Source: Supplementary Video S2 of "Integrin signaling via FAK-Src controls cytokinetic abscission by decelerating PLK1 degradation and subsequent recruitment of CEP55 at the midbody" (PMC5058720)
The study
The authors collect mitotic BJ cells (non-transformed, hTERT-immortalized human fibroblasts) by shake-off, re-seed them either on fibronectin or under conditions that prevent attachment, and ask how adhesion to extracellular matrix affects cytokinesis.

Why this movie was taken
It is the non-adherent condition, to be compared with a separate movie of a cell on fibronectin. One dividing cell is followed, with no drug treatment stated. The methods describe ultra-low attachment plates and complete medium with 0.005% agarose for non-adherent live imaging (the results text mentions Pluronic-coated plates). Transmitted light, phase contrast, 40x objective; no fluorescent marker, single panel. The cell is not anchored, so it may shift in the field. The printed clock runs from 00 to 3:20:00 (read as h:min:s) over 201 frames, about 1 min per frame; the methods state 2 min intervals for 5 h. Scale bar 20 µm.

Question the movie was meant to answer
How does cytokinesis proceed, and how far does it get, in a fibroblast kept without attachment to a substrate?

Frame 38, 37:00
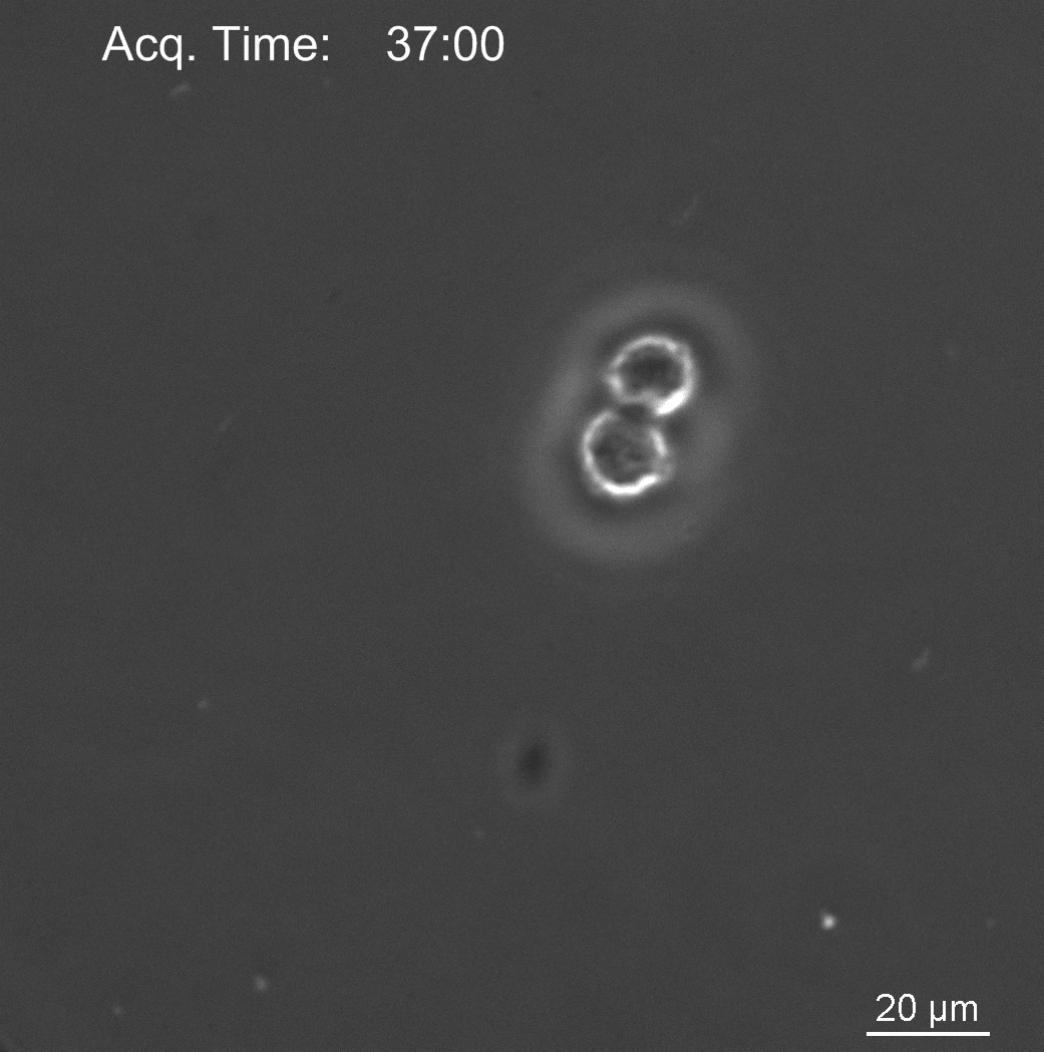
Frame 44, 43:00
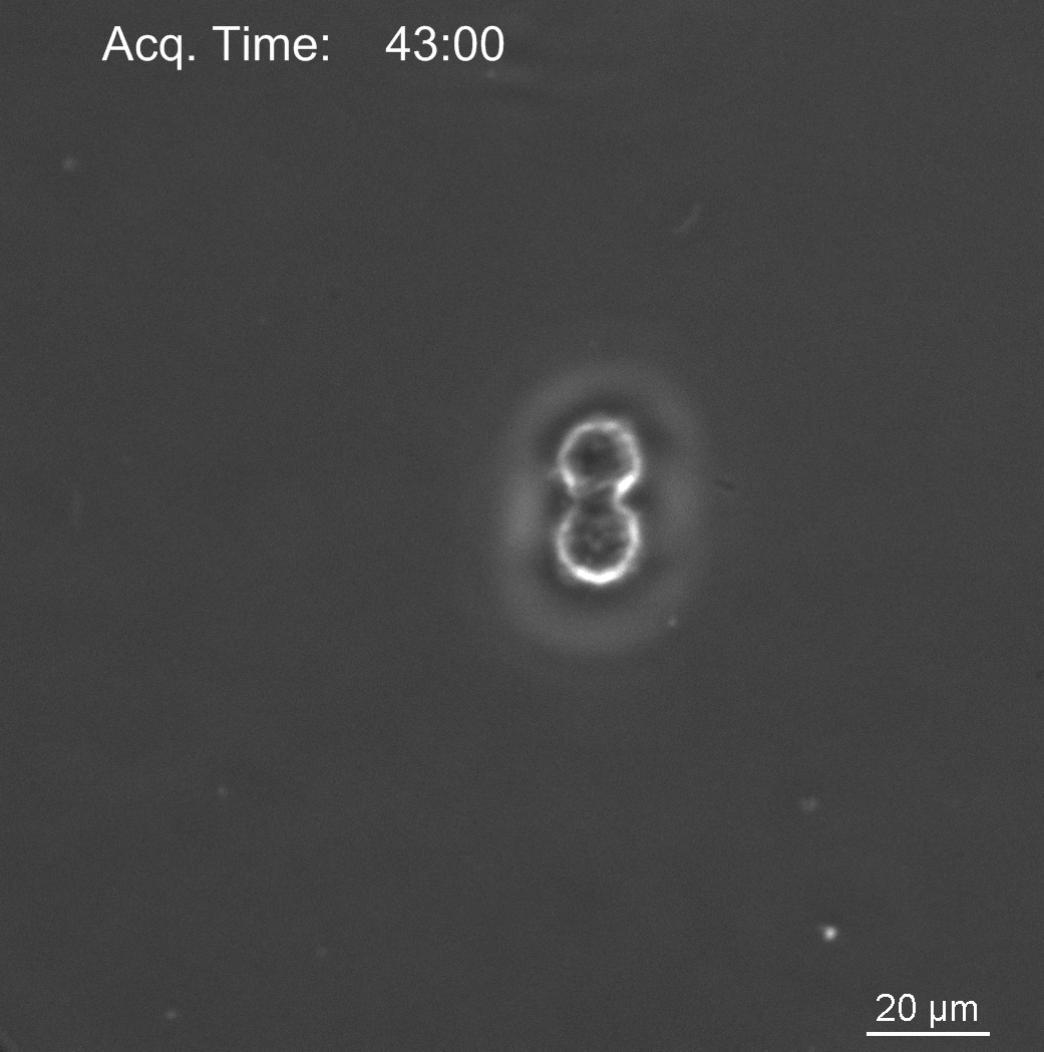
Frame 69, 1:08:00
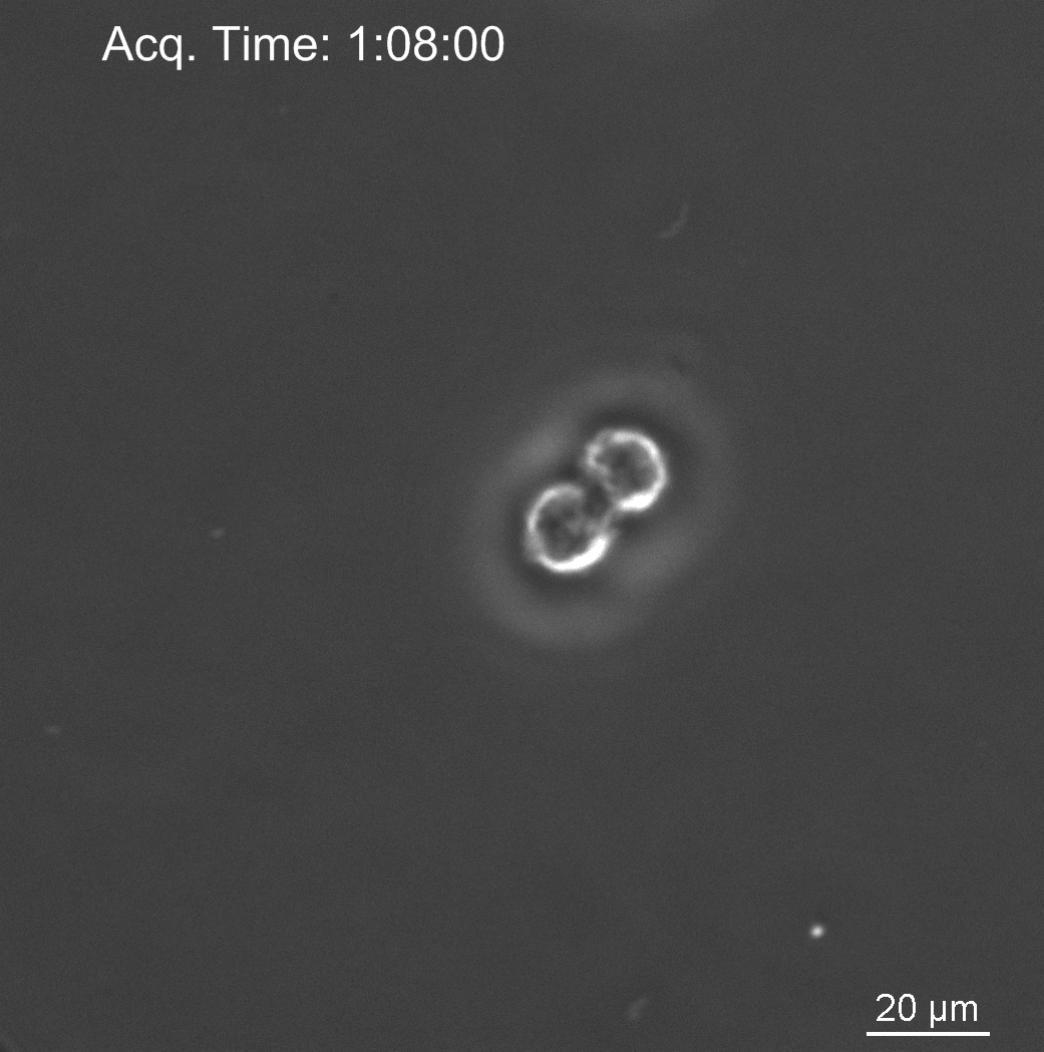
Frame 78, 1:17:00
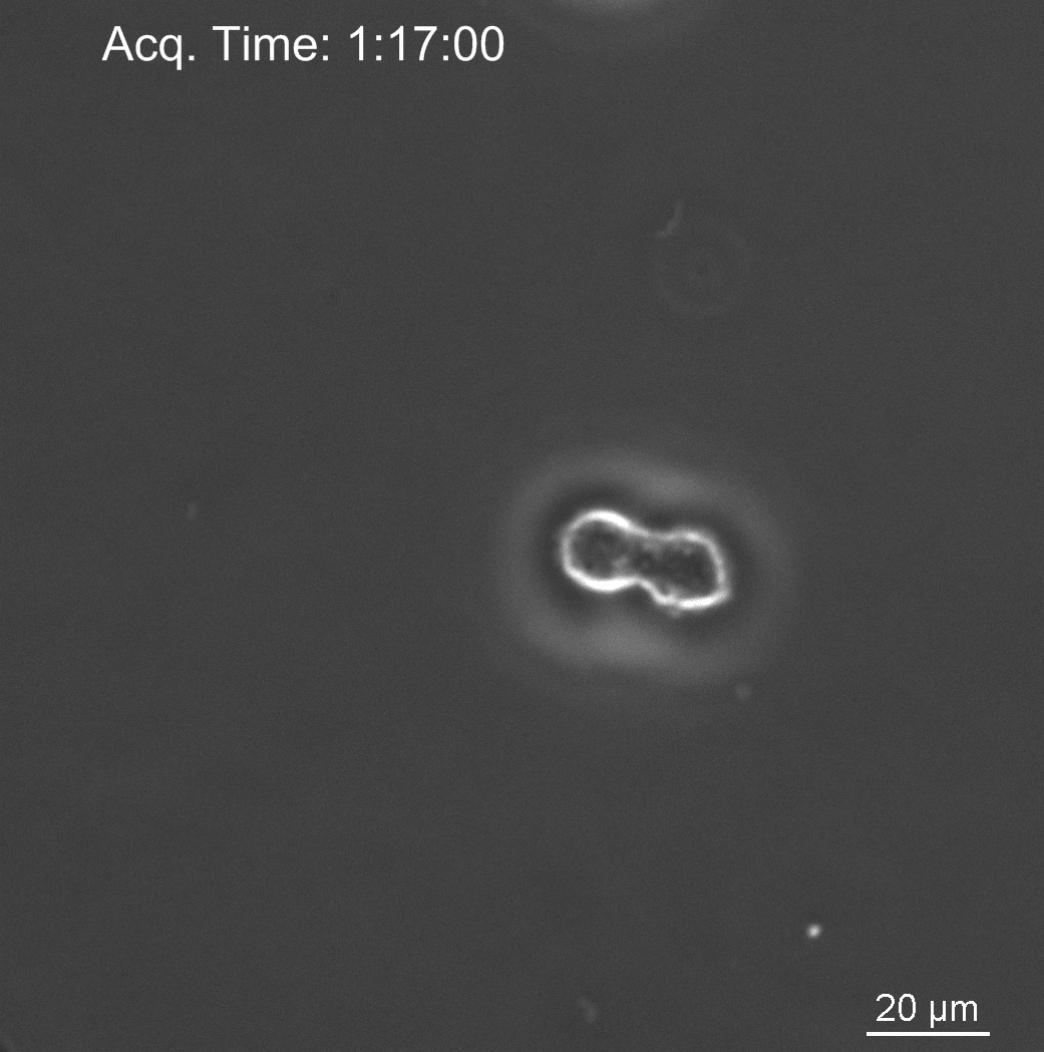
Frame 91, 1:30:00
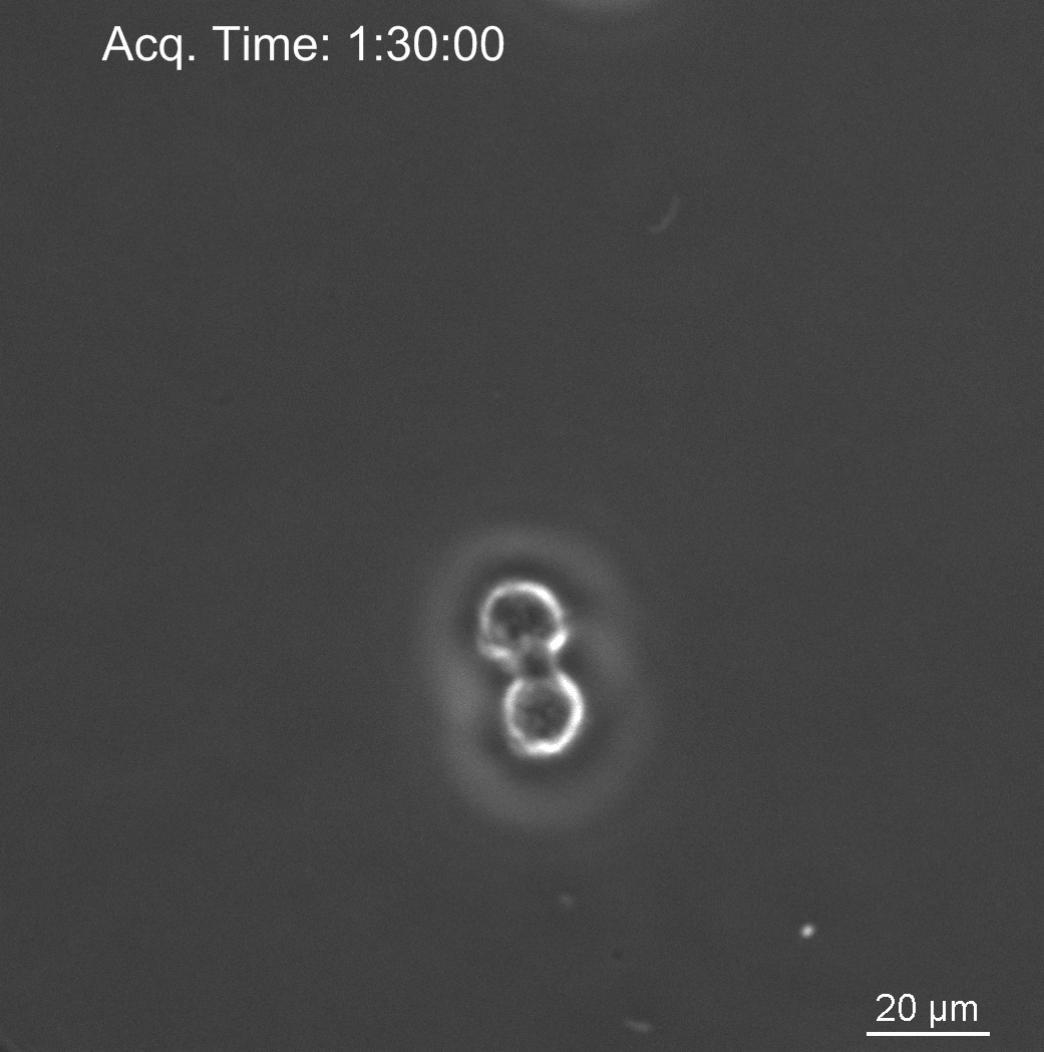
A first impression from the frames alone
A late furrow seems to open wide and then close within about 3 minutes, faster than its first closure. Seen: the neck goes from about 6 µm to about 7-8 µm by 1:17 (frame 78), when the outline runs unbroken from half to half and granules appear to fill the neck. By frames 80-81 two round daughters meet at a narrow junction. The centres stay about 14-14.6 µm apart at the wide view, so end-on tilt explains it poorly. The first closure took 11-13 minutes to lose about 2.5 µm. Established: the RhoA/myosin ring normally disassembles once the bridge matures, so strong re-constriction over an hour after furrowing would be unexpected. Inference: the equator keeps or regains contractility, or an elastic scaffold such as septins springs back. The main rival is a flattened neck rolling from broad side to narrow side, since the pair turned during this time.

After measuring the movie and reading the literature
Floating cell pair: neck outline narrows suddenly
In one unattached dividing fibroblast, the outline of the neck between the daughters looks wide for seven frames and then narrows in one frame, but a single flat view of a tumbling pair cannot show whether the neck itself closed, and nothing points to a furrow contracting again.

A fibroblast dividing without a surface to hold pinches into two lobes but cannot separate. The first reader saw the neck of one such pair, over an hour in, seem to open and snap shut, and suggested renewed contraction at the equator.

What cannot be tested comes first. This is one pair in one flat view: there is no 3D section, no myosin or RhoA marker, and no direct measure of roll. The two tests I could make of my preferred account, rolling of an uneven neck, did not support it. Width changes are not larger when the visible interior changes more (rho +0.14 between texture match and change, the wrong sign), and notch asymmetry does not track width.

The outline change is real. Three edge measurements agree that frames 73-79 are wide (7.3 µm) and 81-90 narrower (5.8 µm), as does the eye. But the fall is a single frame step, 7.2 to 4.4 µm, with a rebound to 5.9, so no closing course was resolved. The neck was already 7.5 µm at frame 73.

It is not unique. Ten falls and seven rises of at least 1.5 µm within three frames are found by two estimators together. Most come later: before frame 120 only two falls and one rise qualify, so this is the clearest step in the first two hours. Some late swings, such as 151-155, have faint edges and may be overstated.

I still favour a viewing effect, at 45%. Interior texture is largely replaced every minute (0.59, against 0.93 for a small in-plane turn), notches are often one-sided, and abrupt rises accompany the falls. Tilt does not explain this event: lobe spacing is similar in wide (13.35 µm) and narrow (13.67 µm) phases, though it affects late frames. Faint edges add error. Against the viewing account, width keeps memory over minutes, so a real passive shape change, perhaps with blebbing at 77-78, stands at 27%. Active re-constriction has no evidence of its own (8%).

The two other movies show attached cells that flatten, so are no test. The paper reports only that suspended furrows stall near 5 µm; Figures 1-4 and S1-S2 show no reopening. The nearest work, from the same group, finds that septin stays and late furrows in detached BJ cells mostly do not regress, and warns about focus in suspension. I found no report of minute-scale reopening and reclosure; this movie is not grounds to claim one. Clock and Methods disagree twofold on interval.

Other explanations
(1) Real passive shape change: lobe squeezing or blebbing swells a soft neck, which then settles. About 27%. For: right lobe angular and blebbed at 77-78; plateaus and memory; the failed roll test. Against: one-minute reversals elsewhere; no 3D section. 
(2) Edge ambiguity. About 15%, as a contributor rather than the cause of the 73-79 versus 81-90 difference. For: neck edges are faint, the three estimators share the same edges, and at 152-154 the eye does not clearly see the size of swing the numbers give; 4.4 at frame 80 may be exaggerated. Against: re-measurement SD 0.07 µm, and the plateau difference holds in three estimators. 
(3) End-on tilt. About 5%. For: width rises as centre distance falls in frames 120-201 (rho -0.59); frame 167 shows overlapping lobes. Against: rho -0.05 in frames 50-120, and similar spacing in wide and narrow phases (13.35 versus 13.67). 
(4) Active RhoA/myosin re-constriction or septin spring-back. About 8%. For: the step is the clearest in the first two hours and is comparable in size to the first closure. Against: no marker, one-frame step, equally abrupt rises. Untested.

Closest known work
Nearest: PMC5823655 (opened, passages), same group and cells. Furrows regress only before late ingression; after 3 h in suspension midbody proteins are lost but septin stays along the ingressed membrane and most cells do not regress. Same: cell and detached late neck. Differs: fixed-time staging, no minute-scale width, no re-closure. 
PMC6702736 (opened, passages): septin suppresses regression in detached BJ cells; a BJ cell stays bi-lobular for 25 h; the authors note the abscission plane is not in focus in all suspended cells, a caution that applies here. 
PMC3741384 (opened, passages): multilobular cells in suspension; no neck dynamics seen. 
PMC12191188 (opened, word search): suspended mesenchymal stem cells; no matching passage. 
PMC5735089 (not opened; abstract): detached Dictyostelium furrow then fail at abscission. 
Left as new: only the unproven possibility of minute-scale width changes in a stalled neck.

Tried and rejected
Threshold outline dropped: halo filled the notches, necks up to 22 µm. Ring pairing failed on frames 70, 72, 103, 118, 188; left out. Chord-of-spheres tilt model unusable: fitted radii are below half the centre distance. Roll tests by notch asymmetry and by texture change against width change both failed to support roll. Gradient estimator fails in isolated frames (near 99, 105), hence joint counts. My first version treated all 12 falls and the 151-155 swings as equal to this event; narrowed after a check. Direct roll tracking, 3D section and myosin readout cannot be done with this movie. Eight searches of titles and abstracts found no report of minute-scale reopening and reclosure in detached fibroblasts.

